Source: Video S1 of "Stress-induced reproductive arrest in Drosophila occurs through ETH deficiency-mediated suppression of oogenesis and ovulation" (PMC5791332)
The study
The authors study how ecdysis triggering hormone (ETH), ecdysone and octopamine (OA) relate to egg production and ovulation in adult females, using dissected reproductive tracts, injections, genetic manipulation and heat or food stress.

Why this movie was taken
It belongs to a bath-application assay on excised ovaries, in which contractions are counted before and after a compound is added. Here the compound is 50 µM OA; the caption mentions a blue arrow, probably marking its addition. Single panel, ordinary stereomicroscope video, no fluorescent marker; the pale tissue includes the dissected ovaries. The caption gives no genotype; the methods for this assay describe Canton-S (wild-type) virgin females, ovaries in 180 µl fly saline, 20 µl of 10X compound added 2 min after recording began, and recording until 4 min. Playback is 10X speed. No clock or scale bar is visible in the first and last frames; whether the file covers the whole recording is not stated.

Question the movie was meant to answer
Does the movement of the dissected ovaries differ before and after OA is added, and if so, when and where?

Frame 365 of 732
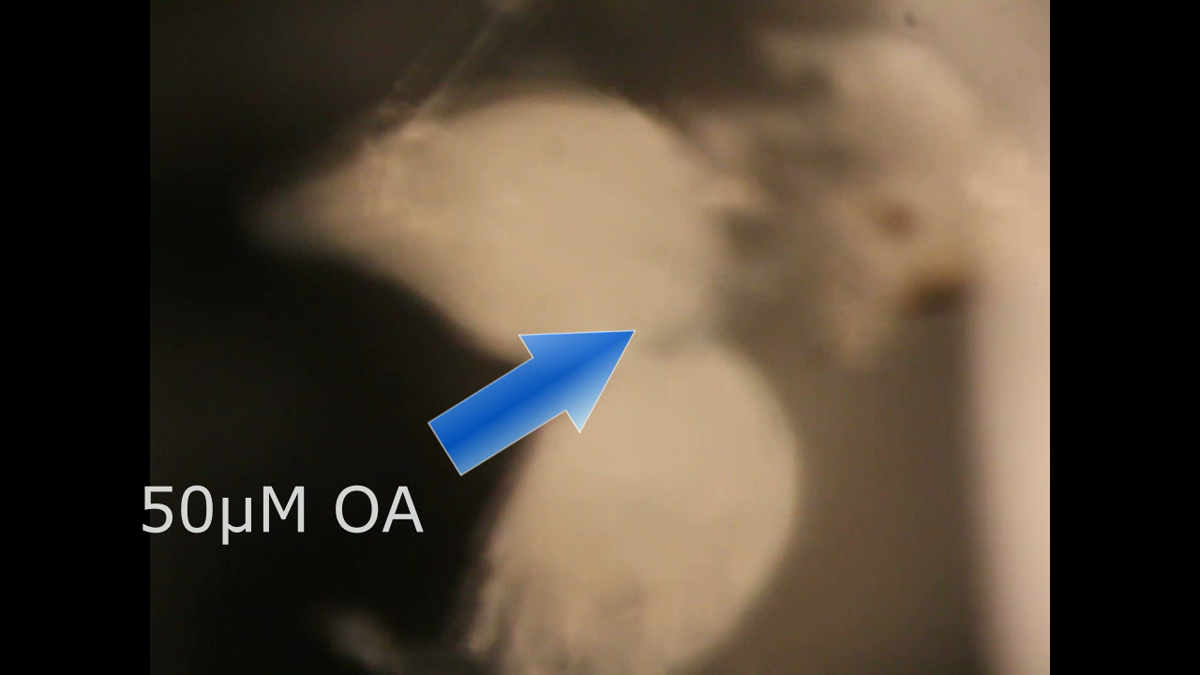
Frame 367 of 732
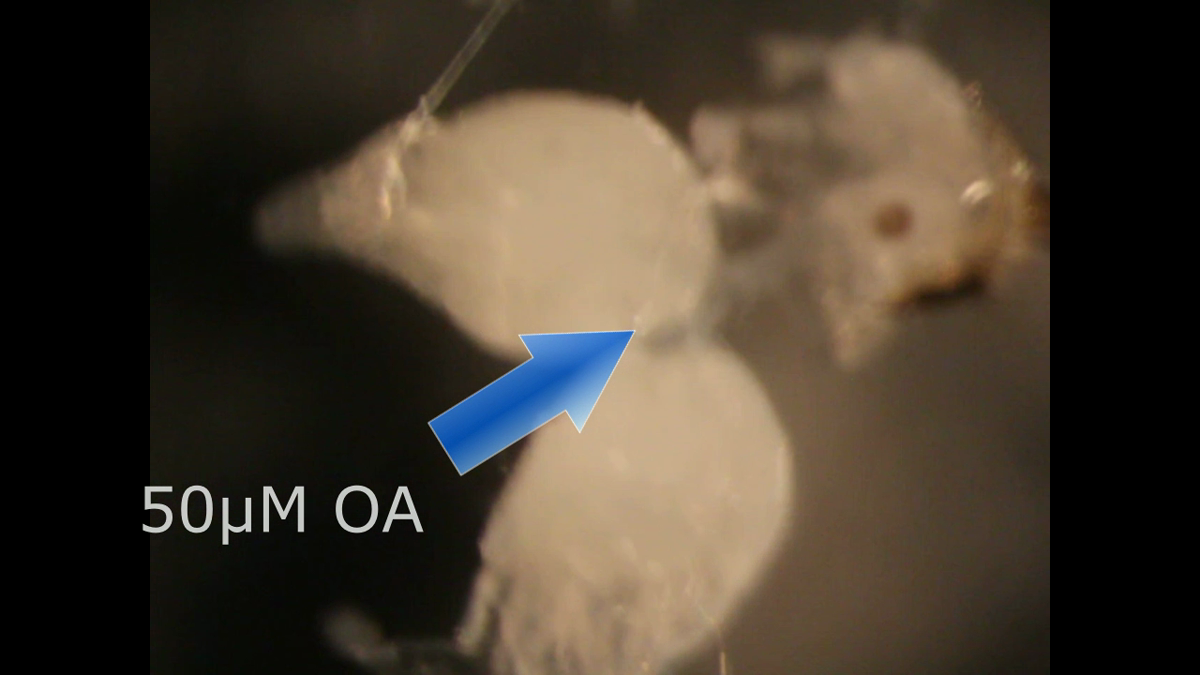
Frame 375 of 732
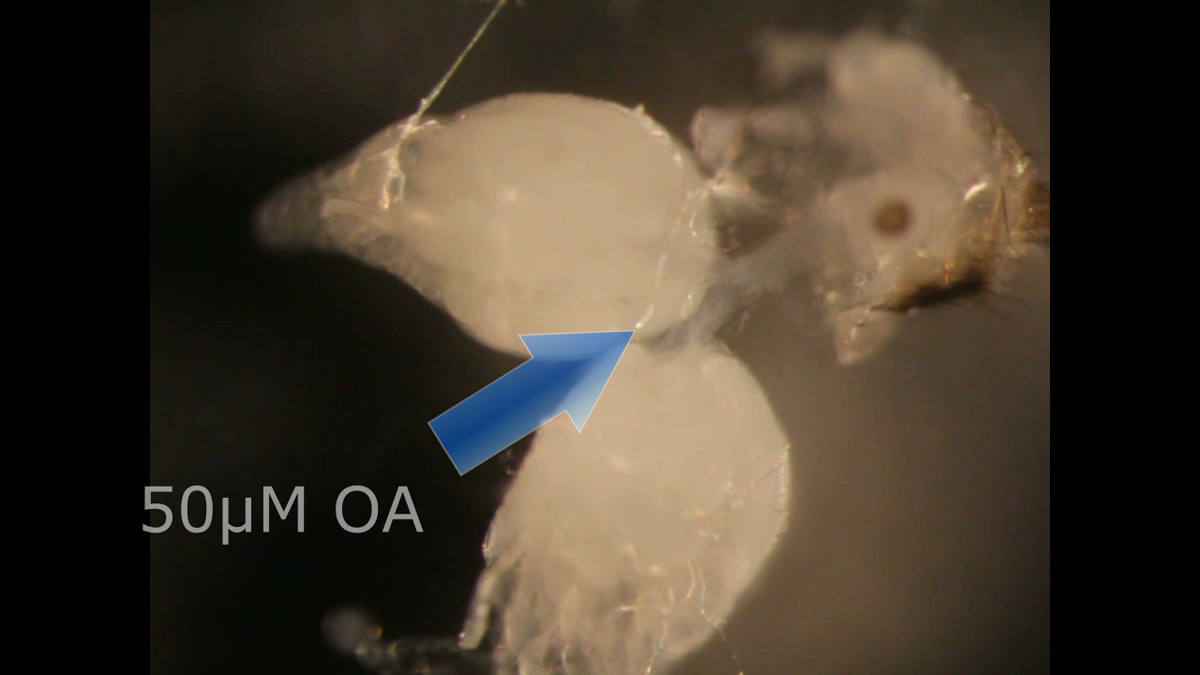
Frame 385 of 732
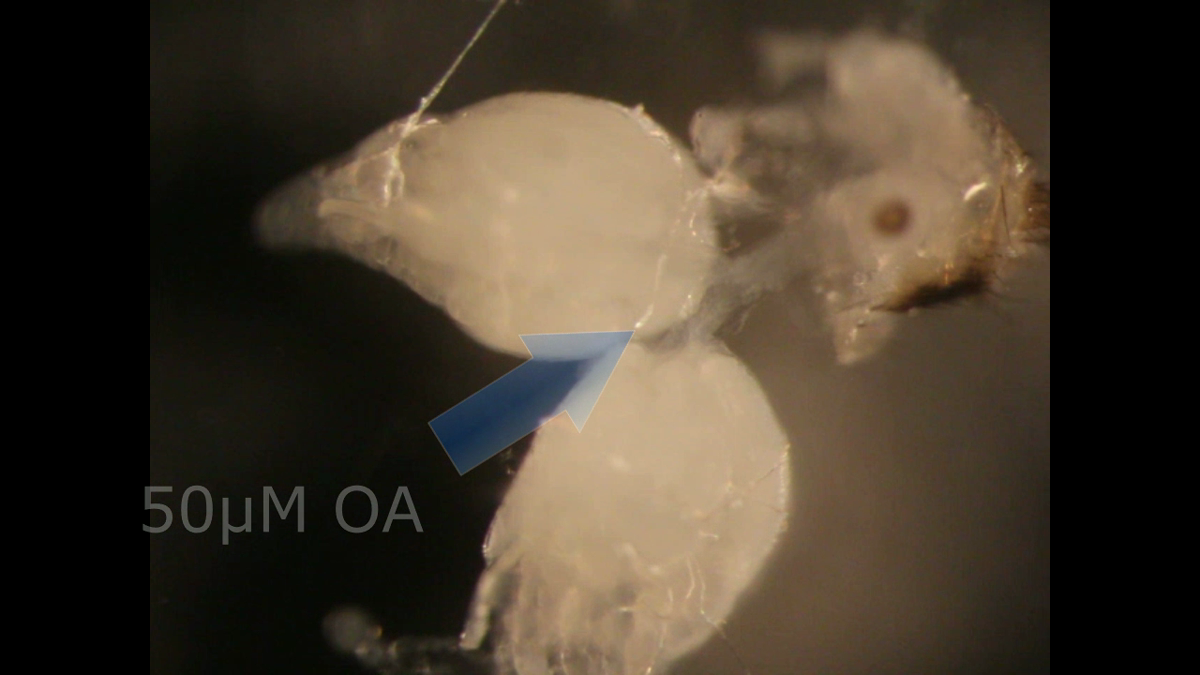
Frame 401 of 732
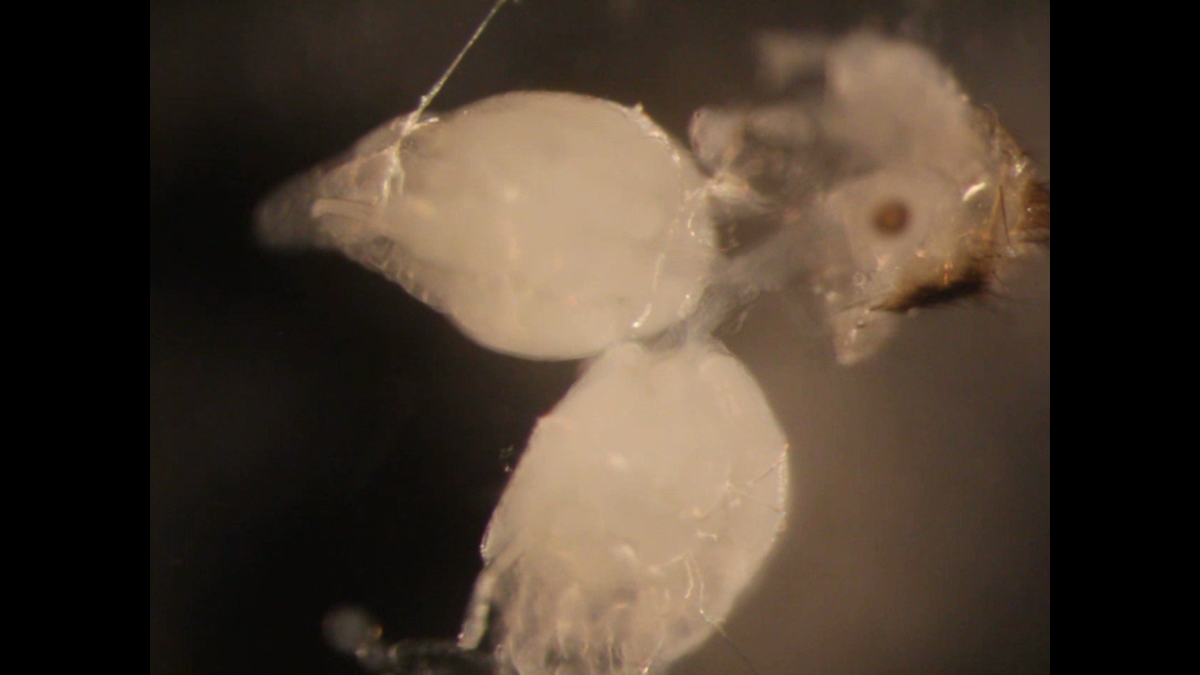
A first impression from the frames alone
Two contractile activities start at different delays: local ovariole bulging first, whole-ovary pulls much later. Seen: after the pipette-linked blur at about frame 365, short stretches of the tapered ovary's anterior margin begin bulging and sinking back by about frame 383. The splayed ovary's first large pull toward the oviduct junction comes only around frames 477-481. If the file spans 4 min evenly, the delays are about 6 s and 37 s. Established: the ovariole (epithelial) sheath and the peritoneal sheath are separate muscle layers that can contract independently. Inference: the layers may differ in octopamine receptors, signalling (fast calcium versus slower cAMP or build-up to a burst threshold) or drug access. The early activity could also be a mechanical response to added fluid, with only the late pulls being drug-driven.

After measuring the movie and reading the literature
Local ovary twitching precedes large joint pulls
In one dissected pair of fly ovaries given octopamine, small patches of both ovaries began to twitch within seconds, but large pulls moving both ovaries together switched on abruptly about half a minute later; this order did not repeat in the one other movie where it could be checked.

Three things limit this finding. There is no saline-only movie; the muscle layers are not labelled; and in the only other movie where the order can be tested, it did not repeat (0 of 1, ETH rather than octopamine).

What is seen, in one preparation: before octopamine both ovaries are almost still. Frame 365 shows the pipette blur, which matches the stated two-minute addition if the file spans four minutes. The image settles by 375-379. Small patches then start to move, first at about 381-385. By frame 395, 4 of 13 local boxes have shifted more than 2 px in one step, two on the tapered ovary and two among the splayed ovary's ovarioles; before 477, 8 of 13 have. None of 3 base boxes has, and all 3 pass 2 px at frame 477, when maxima rise from 0.9-1.9 to 8-14 px. The tapered margin also creeps outward over this interval. Later, at 560-634, large pulls pause while the anterior margin keeps moving.

So the two-delay observation is confirmed, narrowed in four ways: early activity is patchy, it occurs in both ovaries rather than only the tapered one, the large pulls move both, and the base already twitches by less than 2 px from about 407.

The ordinary reading is strong. Middleton and colleagues described separate ovariole and peritoneal muscle layers with largely independent bursting rhythms. The source's Fig. 3d plots base calcium bursts some 30 s after 50 µM octopamine, and Fig. 4g an oviduct calcium peak at about 40 s, so a delayed base phase is expected. The contraction figures do not separate local activity from base pulls.

The cause of the early activity is open. In the ETH movie the first movement after addition is a shift of the whole upper ovary, before local activity in the left one, and no large joint burst follows. That may reflect fluid, ETH or chance. Undrugged bouts recur every 0.3-2.5 min, so with one preparation the order may be chance, although no base step passed 2 px in 501 before addition. Receptors, signalling route and drug access are untested; reports that OAMB and Octβ2R were not detected in reproductive muscle make direct muscle receptors less simple.

I rate it a new case of a known kind. Repeated saline and octopamine additions, scoring local boxes, margin position and base pulls separately, would decide it.

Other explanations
1. Early local activity is a response to added fluid, only the late burst being drug-driven, about 35%. For: S2 also moves soon after addition (349-351, whole upper ovary; anterior left activity from about 359 by threshold). Against: in S1 local steps continue at a similar rate later (10 of 117, then 39 of 520). ETH acts through OA release, so S2 is no drug-free control. Motion after 477 is partly passive pulling and is not used as evidence.

2. The 37 s delay, and so the order, is chance timing of a spontaneous burst, about 30%. For: undrugged bouts recur every 0.3-2.5 min (PMC1526757); Fig. S1C shows bursts before treatment; N is 1 and S2 does not repeat the order. Against: 0 of 501 base steps over 2 px in about 110 s before addition; delays in Fig. 3d are similar.

3. One process of growing strength: slow distension loads the wall until the base fires, about 25% as a contributor. For: the margin shift is smooth and flattens soon after bursting starts; small base twitches from 407; one upper-margin box grows 2.4 to 4.2 px across 477. Against: lower-margin maxima do not grow (3.2 to 2.5 and 2.9 to 3.3 px) while the base rises 5- to 9-fold.

4. Focus or overlay artefact: under 5%.

5. Drug reaching exposed ovarioles first: possible, untestable without dye. The early response of the spread ovarioles would fit.

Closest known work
Nearest: PMC1526757 (Middleton 2006, opened by passages). Same: two muscle sheaths, independent ovariole and peritoneal rhythms, bursts, larger peritoneal contractions in 100 nM octopamine. Different: no frequency change, and no order of onset after addition in the passages read. Left as new: the onset order and the slow margin shift, in one preparation.
PMC5791332 (source, opened): delayed base calcium bursts in Fig. 3d; no comparison with ovarioles.
PMC10917510 (opened by passages): receptor map; states that neither OAMB nor Octβ2R was detected in reproductive muscle, which weakens a direct muscle-receptor account.
PMC4123956 (opened by passages): Octβ2R acts in oviduct epithelium; octopamine enhances ovary and inhibits oviduct contraction.
PMC2650798 (abstract only): OAMB in oviduct epithelium.

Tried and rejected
My earlier statement that S2 shows early local activity without a joint burst left out its whole-ovary shift at 349-351; corrected after a check. Also dropped: using late growth of margin motion against the fluid rival, since pulls contaminate it. Column-wise margin tracing failed near threshold brightness (x=290 and 320). Single-reference tracking hit its search limit, replaced by frame-to-frame shifts. Whole-box differences overlapping the fading arrow or text were set aside. Two scripts failed (second half of). S3 frames were not converted to seconds, and burst frequency was not estimated.

